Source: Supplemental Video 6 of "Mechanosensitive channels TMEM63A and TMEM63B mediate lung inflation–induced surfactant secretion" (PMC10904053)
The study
The authors ask how alveolar epithelial cells sense stretch when the lung inflates, and how this relates to calcium signals and to the secretion of surfactant and ATP. They use mouse lungs ex vivo, cultured cells and knockout mice.

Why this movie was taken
The text cites Video 6 for ultrafast calcium imaging of a mechanically ventilated lung around the first ventilation pulse, to look for signals triggered directly by stretch. The lung, removed from a mouse expressing Cre-dependent tdTomato-GCaMP6f, lies on a coverslip on an inverted fluorescence microscope, with its trachea connected to a ventilator (1 Hz in all the paper's experiments). Single green panel: GCaMP6f, brighter when calcium rises. The label says GCaMP6f is in alveolar type 1 (AT1) and type 2 (AT2) cells, while the text speaks of AT2 cells; the Cre line, tidal volume, frame interval and scale are not stated for this movie. The exact moment of the pulse is not marked in the frames supplied.

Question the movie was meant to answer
Does calcium in these cells change with the first pulse of ventilation, and if so, when and where?

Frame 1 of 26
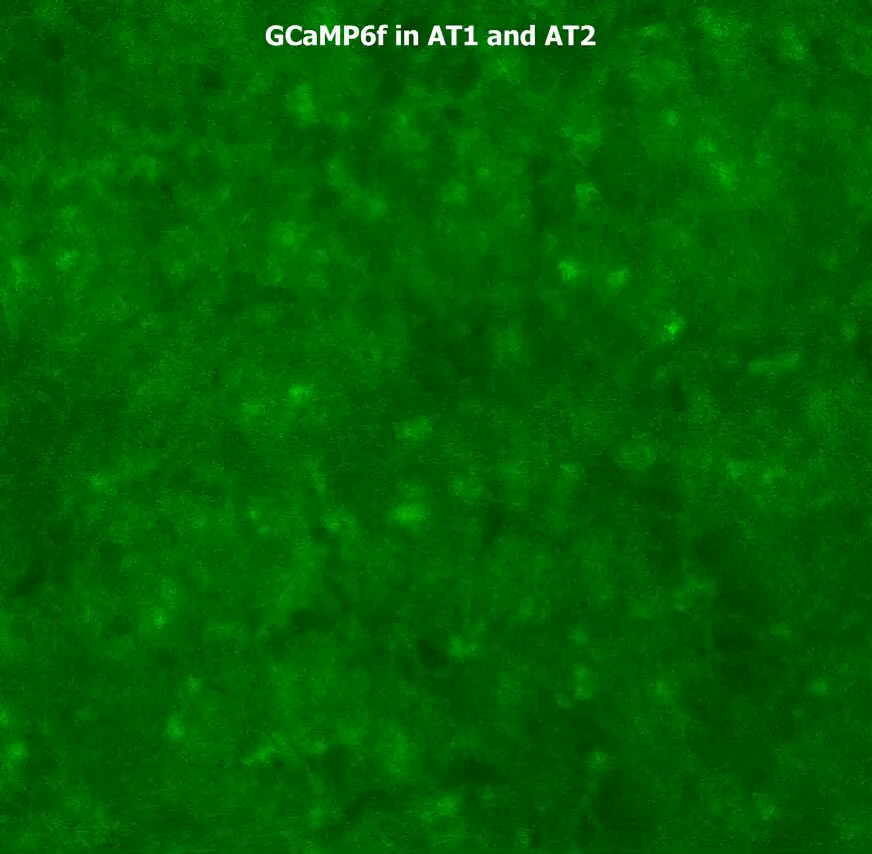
The alveolar epithelium here is most likely near its calcium baseline: GCaMP6f gives a dim, diffuse glow across the tissue, and only scattered, cell-sized spots stand out. Two cell types share this lining. AT1 cells spread into very thin sheets that cover most of the gas-exchange surface, while compact AT2 cells sit among them, often in alveolar corners, and store surfactant in lamellar bodies. A companion recording of this same patch (Video 3) is labelled as AT1 and only part of the AT2 cells. The compact bright spots are probably AT2 cell bodies, and the haze probably combines thin AT1 sheets with out-of-focus epithelium. The thick, nucleus-bearing part of an AT1 cell could also look compact, so shape alone cannot settle identity.

Inflation stretches this lining. From other work, stretch can raise epithelial calcium through mechanosensitive channels or through ATP that stretched AT1 cells release onto purinergic receptors of AT2 cells, and calcium in AT2 cells promotes lamellar-body fusion and surfactant release [PMC5979391]. The first ventilation pulse tests how quickly that coupling starts: a response locked to stretch would favour direct sensing, while a delayed or spreading one would suggest a relay between cells.

One frame cannot say whether the brighter cells hold more calcium, express more sensor or simply lie in better focus, nor whether the pulse has begun. Their present brightness is the reference for what follows, bearing in mind that inflation may shift tissue out of focus.

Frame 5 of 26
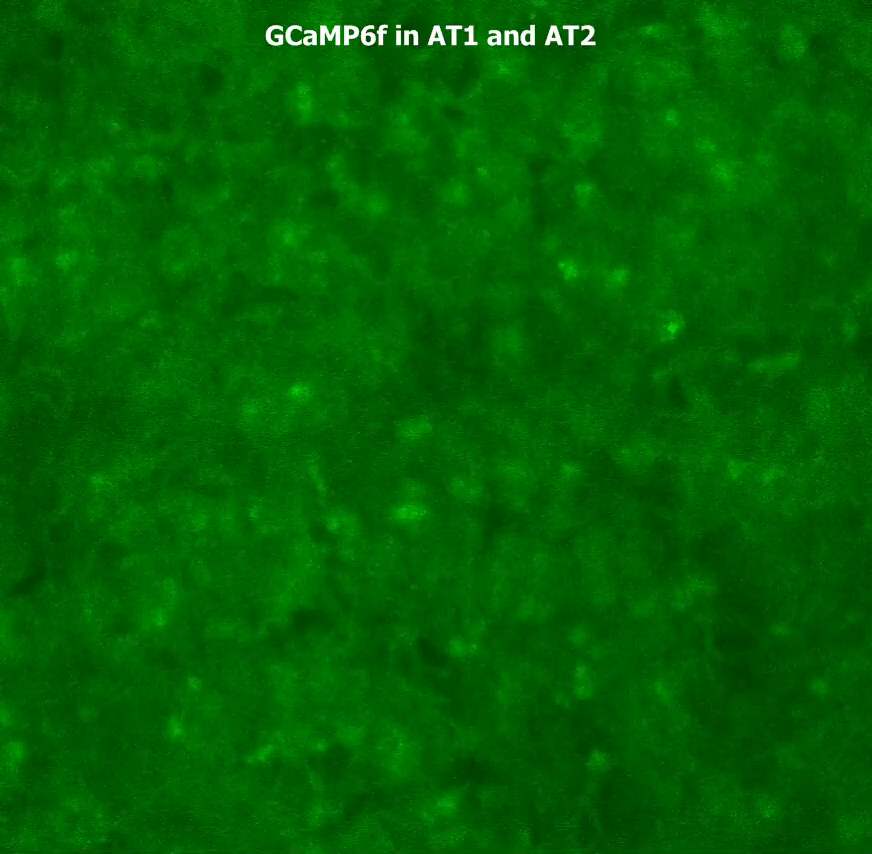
The alveolar epithelium stays at its starting calcium level: no cell brightens beyond the small frame-to-frame flicker, and no GCaMP6f signal spreads from one cell to its neighbours. The same compact cells, probably AT2, remain the brightest and keep their positions relative to one another, so the alveolar walls show no sign of being stretched. Most likely the first ventilation pulse has not yet reached this part of the lung, and these frames serve as the unstretched baseline.

The steadiness of the bright cells fits lasting differences in sensor expression, resting calcium or focus better than brief spontaneous spikes. Because the frame interval is unknown and the imaging is ultrafast, the period may simply be too short to catch a slow calcium oscillation, so it does not show that these cells are silent at rest.

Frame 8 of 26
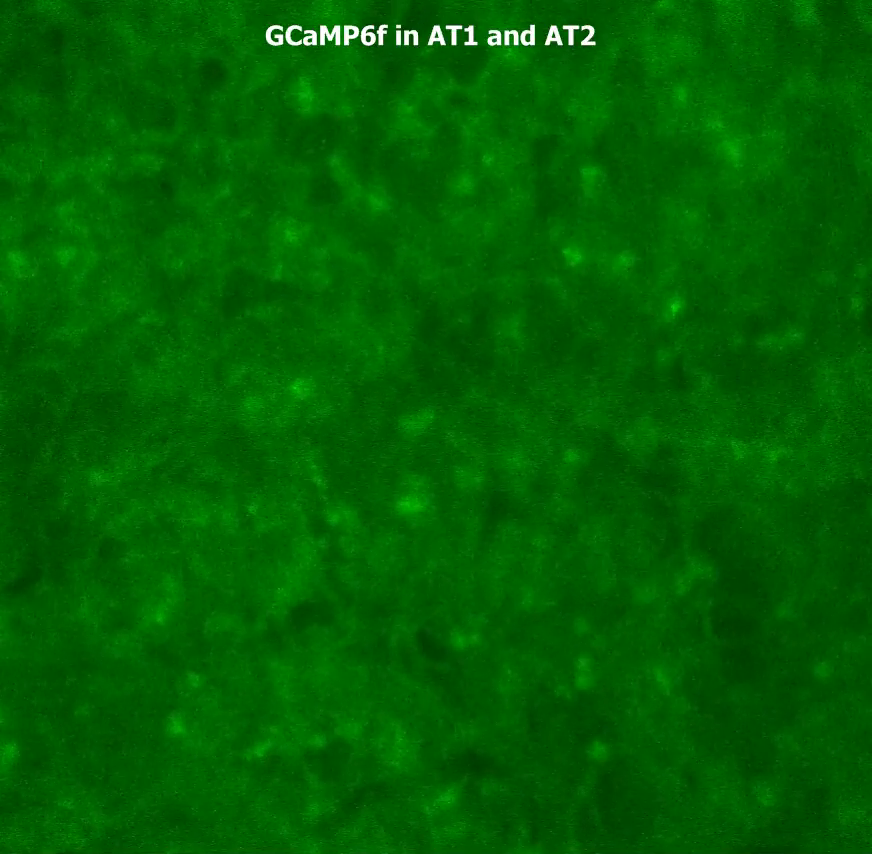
The alveolar tissue is now deforming, probably as air from the first ventilation pulse begins to reach it, and its calcium has not risen detectably. The cells do not shift together as they would if the lung merely slid over the coverslip. Those in the upper right move farthest, while those on the opposite side stay almost in place, so the tissue between them is drawn out by about 2% and sheared. The stretch is already uneven: it is roughly twice as strong toward the upper right as toward the lower left. The movement starts weakly one captured image earlier and then makes its largest step so far; the apparent pause between the two is a repeated frame, so the strain builds without a visible stop.

The compact, probably AT2, cells travel with the walls at close to their earlier GCaMP6f brightness. They dim by about 2% along with the surrounding haze, which fits thinning or a shift in focus and is the opposite of a calcium rise. Either the strain is still too small to open enough mechanosensitive channels, or calcium entry and the sensor's response lag behind it. Uneven filling or tethering to neighbouring tissue could explain the gradient, but without a pressure trace inflation remains an inference.

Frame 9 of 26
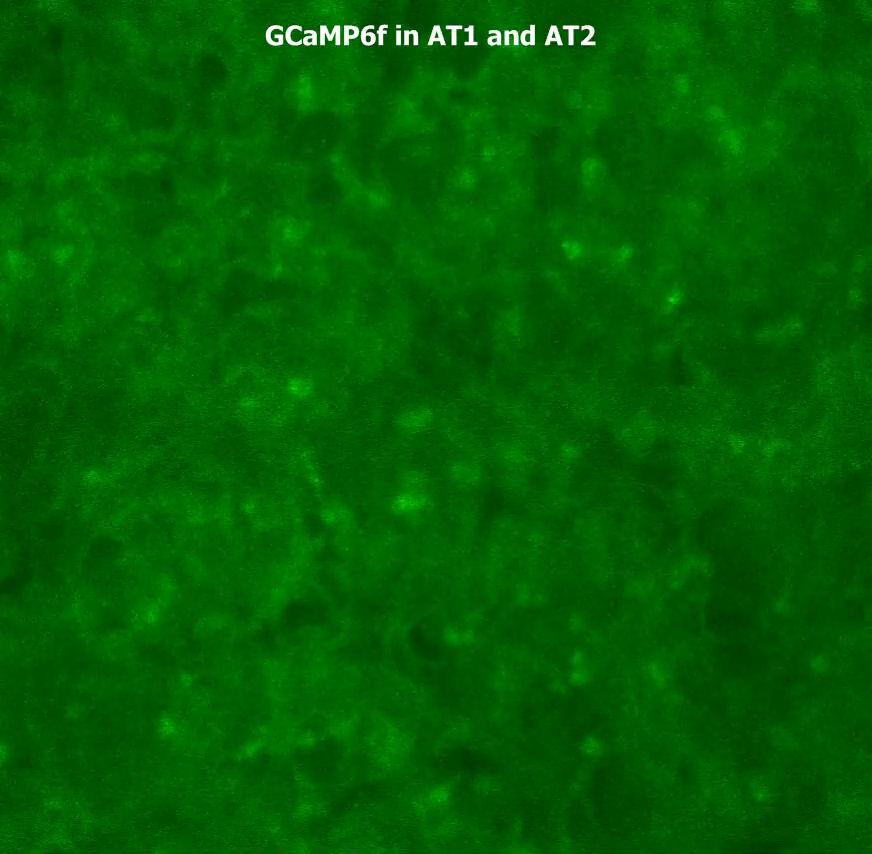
The alveolar walls are being stretched further, and the stretch is directional, still without a detectable calcium rise. The cells that moved most in the previous note keep moving outward, and cells on the opposite side, until now almost still, now move the other way. Compact cells at these two ends separate by about 2% in this single step, while those along the perpendicular axis stay equally far apart or come slightly closer. A lung simply sliding over the coverslip cannot produce this.

Even inflation should lengthen both axes, so this area is probably being pulled by neighbouring alveoli that fill unevenly, or is held where it touches the coverslip.

The probable AT2 cells keep near-baseline GCaMP6f brightness; small differences in sharpness fit refocusing. Stretch therefore precedes any visible response here. Mechanosensitive channels may already be opening, but calcium build-up and GCaMP6f's own lag could hide that, so the silence does not argue against direct sensing.

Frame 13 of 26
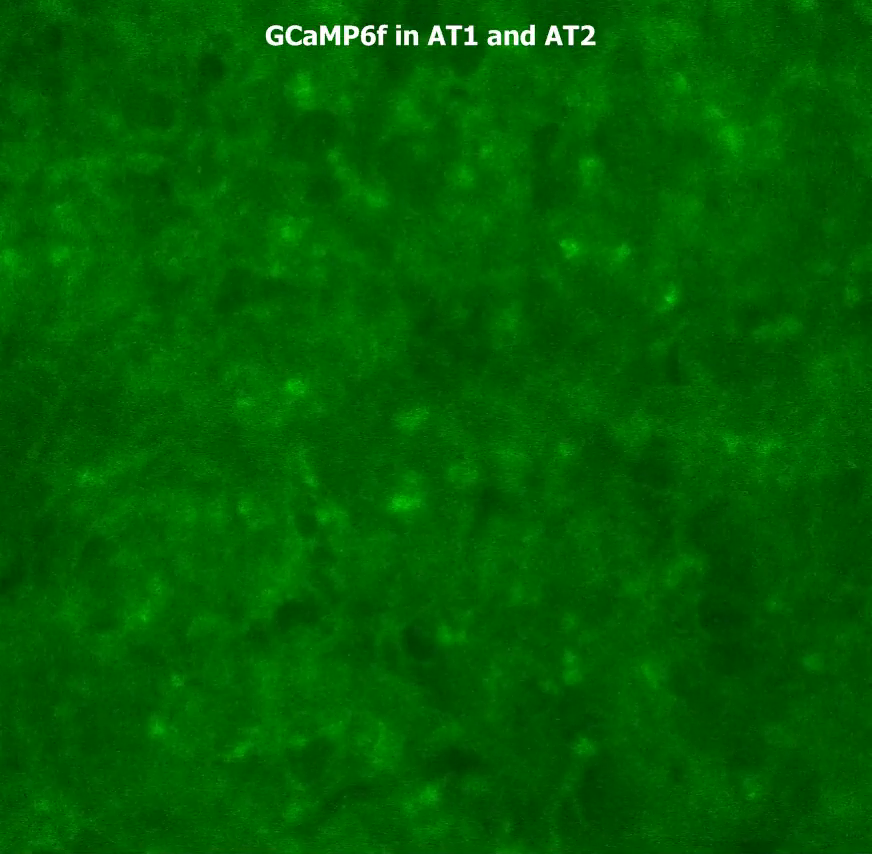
The alveolar walls keep deforming along the same axis, but more slowly, and the epithelium still shows no calcium rise. Nearly all the cells now drift one way. Those in the lower part of the field travel several times farther than those at the top, so the tissue shears as it moves. Compact cells at the two ends of the stretch axis separate by only about another 1%, against about 2% in the previous single step, while spacing across that axis shrinks by about half a percent. The patch is therefore still being reshaped more than enlarged. Probably the fast part of filling here is easing, although uneven expansion of deeper alveoli could also drag this surface layer.

The movement comes as two shrinking steps separated by repeated frames, so the stretch eases steadily rather than in jerks.

The probable AT2 cells show no GCaMP6f increase, and no signal spreads between neighbours. They stay 2–3% dimmer than at rest, as does the haze around them, which fits stretched or slightly defocused tissue. Strain is thus accumulating ahead of any detectable calcium response. This leaves open a strain threshold, slow calcium build-up, sensor lag or delayed ATP signalling.

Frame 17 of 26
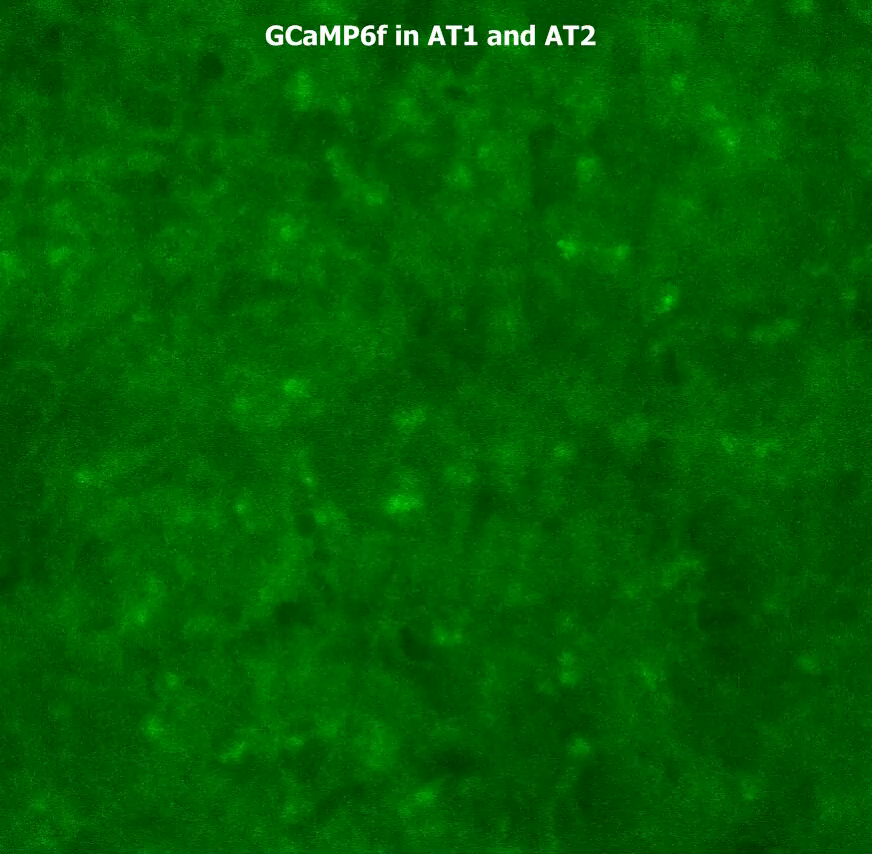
The alveolar walls have nearly stopped stretching, and the epithelium still shows no calcium rise. Cells through the middle and lower field drift together by a small amount, while those near the upper left move least, so a trace of shear remains. Compact cells at the two ends of the stretch axis hold almost constant spacing, about 5% above rest, while the patch is about 2% narrower across that axis and about 3% larger in area. This patch is therefore mainly being carried along, probably because local filling is near a plateau while neighbouring or deeper alveoli still shift it; without a pressure trace, that remains a guess.

The probable AT2 cells show no coordinated GCaMP6f increase. Instead, cells and haze together are about 3% dimmer than at rest, close to the gain in area. Spreading the same sensor over more surface, with some defocus, explains this more simply than calcium falling everywhere at once, though one channel cannot prove it. Calcium thus shows no detectable rise even as deformation slows. If a response is coming, it should now be easier to separate from movement, but the unknown frame interval still prevents us from excluding a brief sensor lag.

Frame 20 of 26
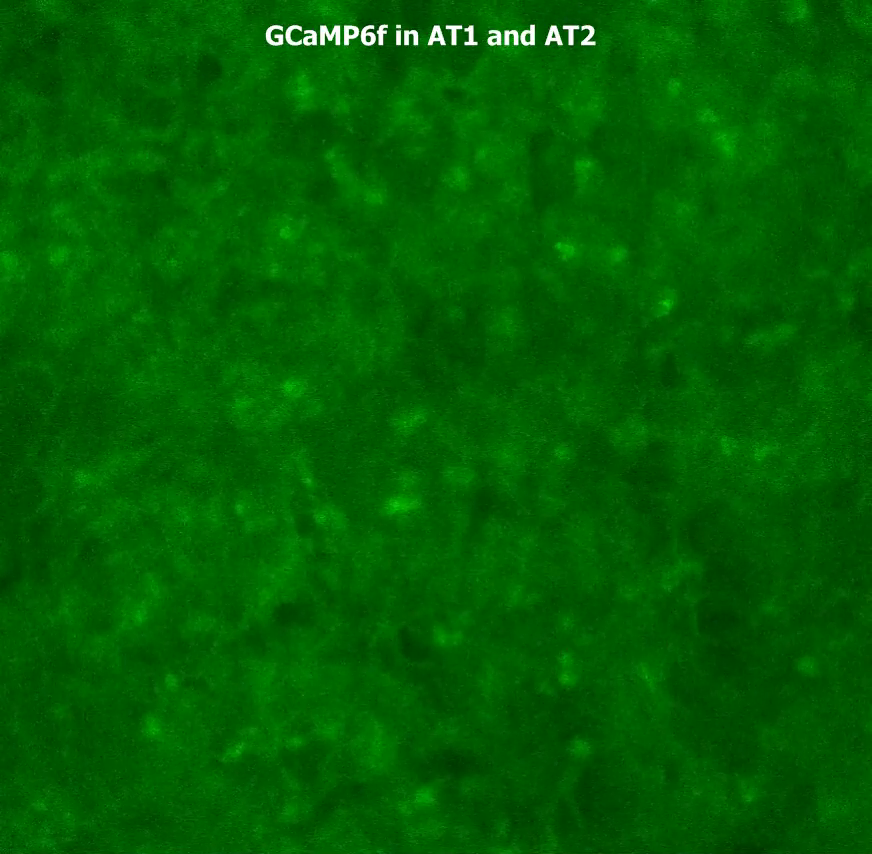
The alveolar walls are beginning to recoil along the axis on which they were stretched. The compact cells in the upper right, which moved farthest outward early on, now move back toward the middle of the field, while central and opposite cells hardly shift. The two ends come closer by only about 0.6% overall, with spacing across the axis nearly unchanged, so about a tenth of the earlier strain is released. Within the upper-right part itself the shortening is about twice as strong, so recoil starts there. Elastic fibres and surface tension probably drive this shortening as local pressure falls. Air redistributing into neighbouring alveoli could also do it, and without a pressure trace the start of expiration remains a guess.

The probable AT2 cells still show no coordinated GCaMP6f rise. Cells and haze regain about 1% of their brightness together, as expected when tissue returns toward its resting area and focus. The strain peak thus seems to have passed here without detectable calcium entry. That weakens the idea of a large, immediate response to this stretch, but a slower one, including ATP-mediated signalling, could still follow.

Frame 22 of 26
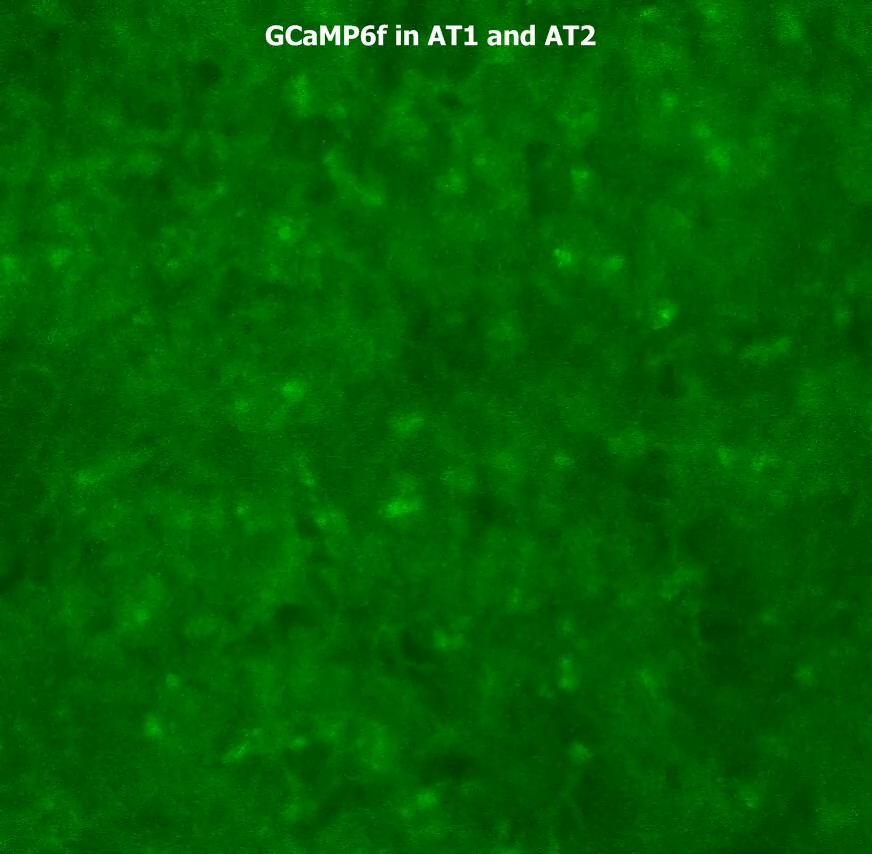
The alveolar walls keep recoiling, and the epithelium still shows no calcium rise. The compact cells in the upper right again travel farthest back toward the middle of the field, central cells follow by less, and those in the lower left barely move, so the recoil mirrors the earlier stretch. The two ends of that axis come closer by nearly another 2%, and spacing across it begins to widen again, by about half a percent. The shortening arrives in one captured step; the stillness before it is a repeated frame. This retracing fits elastic return during deflation better than the lung slipping on the coverslip, and weakens the idea of mere local air redistribution, though pressure is still unknown.

Among the probable AT2 cells, one of those carried back looks slightly crisper while others nearby and in the lower right soften, which suggests refocusing. On average, cells and haze brighten together by about 1%, back toward but still below their resting level, as the patch loses about 1% of its area. That is a return, not a GCaMP6f response. Neither stretch nor its partial release has yet produced detectable calcium entry; a delayed signal remains possible.

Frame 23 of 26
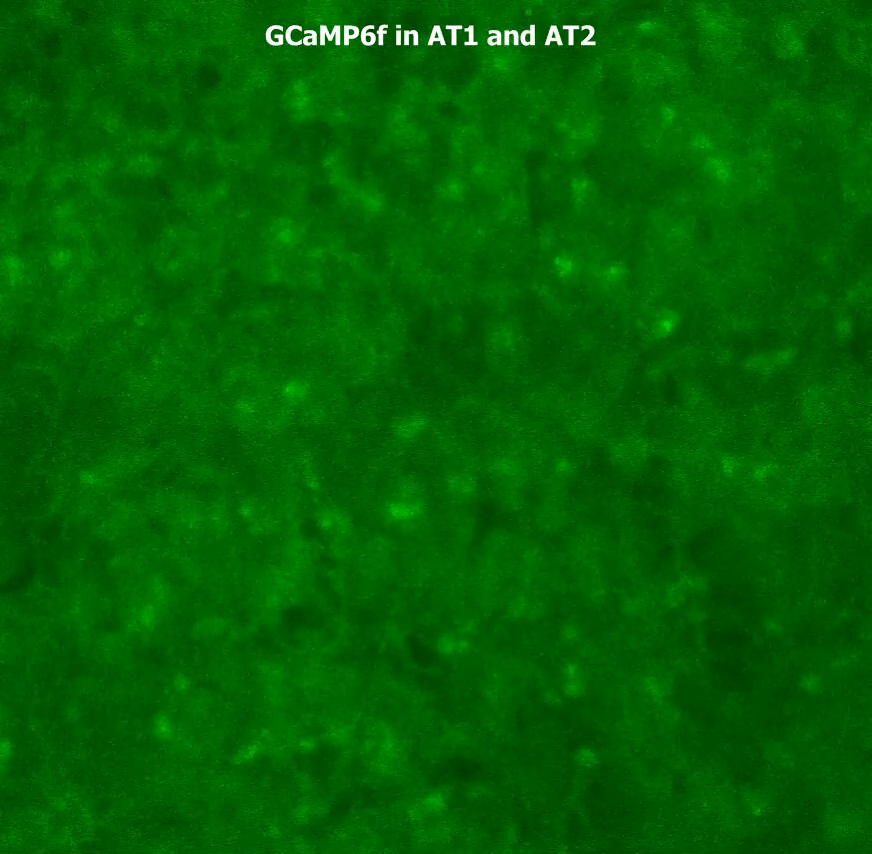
The alveolar walls now make their largest recoil step so far, slightly beyond the previous one, still without a detectable calcium rise. Cells in the lower left, which barely moved in the previous step, now shift inward while those in the upper right continue back toward the middle. The two ends of the stretch axis come about 2% closer, reversing the earlier outward pull.

Spacing across this axis keeps growing, now by roughly 1%, continuing the widening that began in the previous step. The patch is losing about 1% of its area and springing back in shape at the same time, as expected if walls recoil while unevenly emptying neighbours or the coverslip constrain them. Deflation remains likely, but this surface patch may not represent strain in the whole lung.

The probable AT2 cells and the haze return to their starting GCaMP6f brightness and do not pass it as a group. A bright spot at the lower left edge was already there at the start of the movie; the stretch carried it out of view and the recoil brings it back, so it is no evidence of activation. Even this rapid unloading has no visible immediate calcium response, though sensor lag or later signalling could still hide one.

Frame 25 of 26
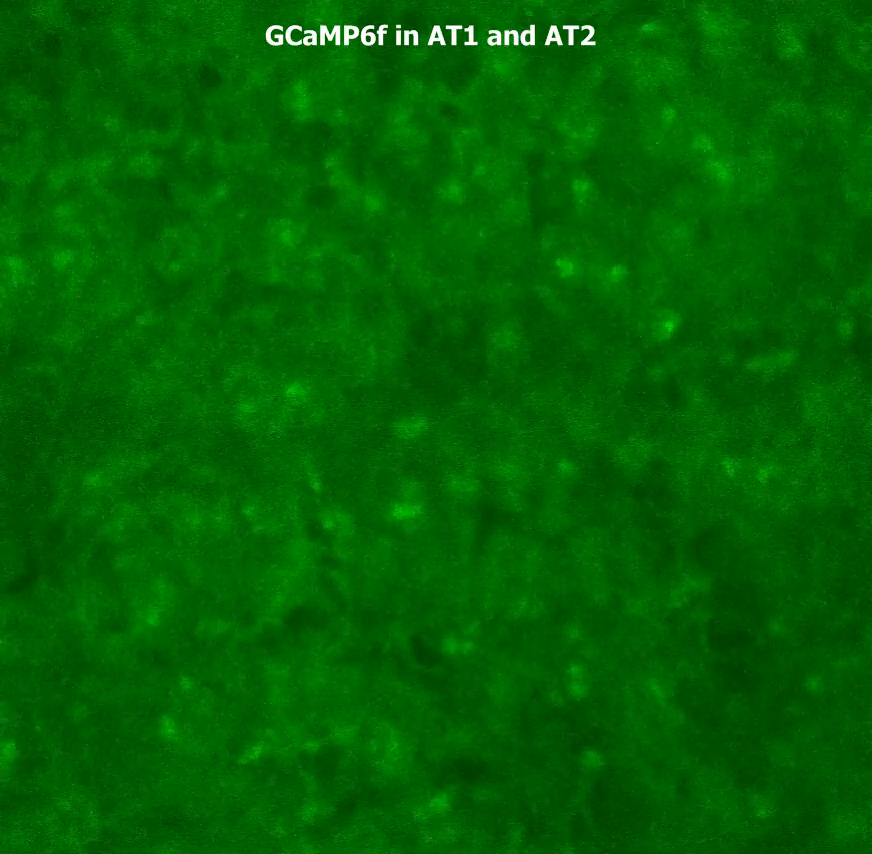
The alveolar walls are still recoiling, but the fast phase has passed, and the epithelium still shows no calcium rise. Cells in the lower half shift together, carrying those at the lower left farthest inward, while cells near the top hardly move and central ones move only slightly. The tissue is therefore mostly sheared, with the same weak movement near the top as during stretching. The ends of the stretch axis come only about 0.5% closer, against about 2% in the previous recoil step, and remain about 0.5% beyond their resting distance. The shift happens in one step. The stillness after it is a repeated image, so the slowing is real but a full stop is not shown, and local emptying is only probably close to finished.

The probable AT2 cells keep the GCaMP6f brightness they had at rest, and no signal spreads between neighbours. So a visible stretch and most of its release have passed without detectable calcium entry. This argues against a strong response locked to strain here, but a later, ATP-mediated signal could fall outside this short record.

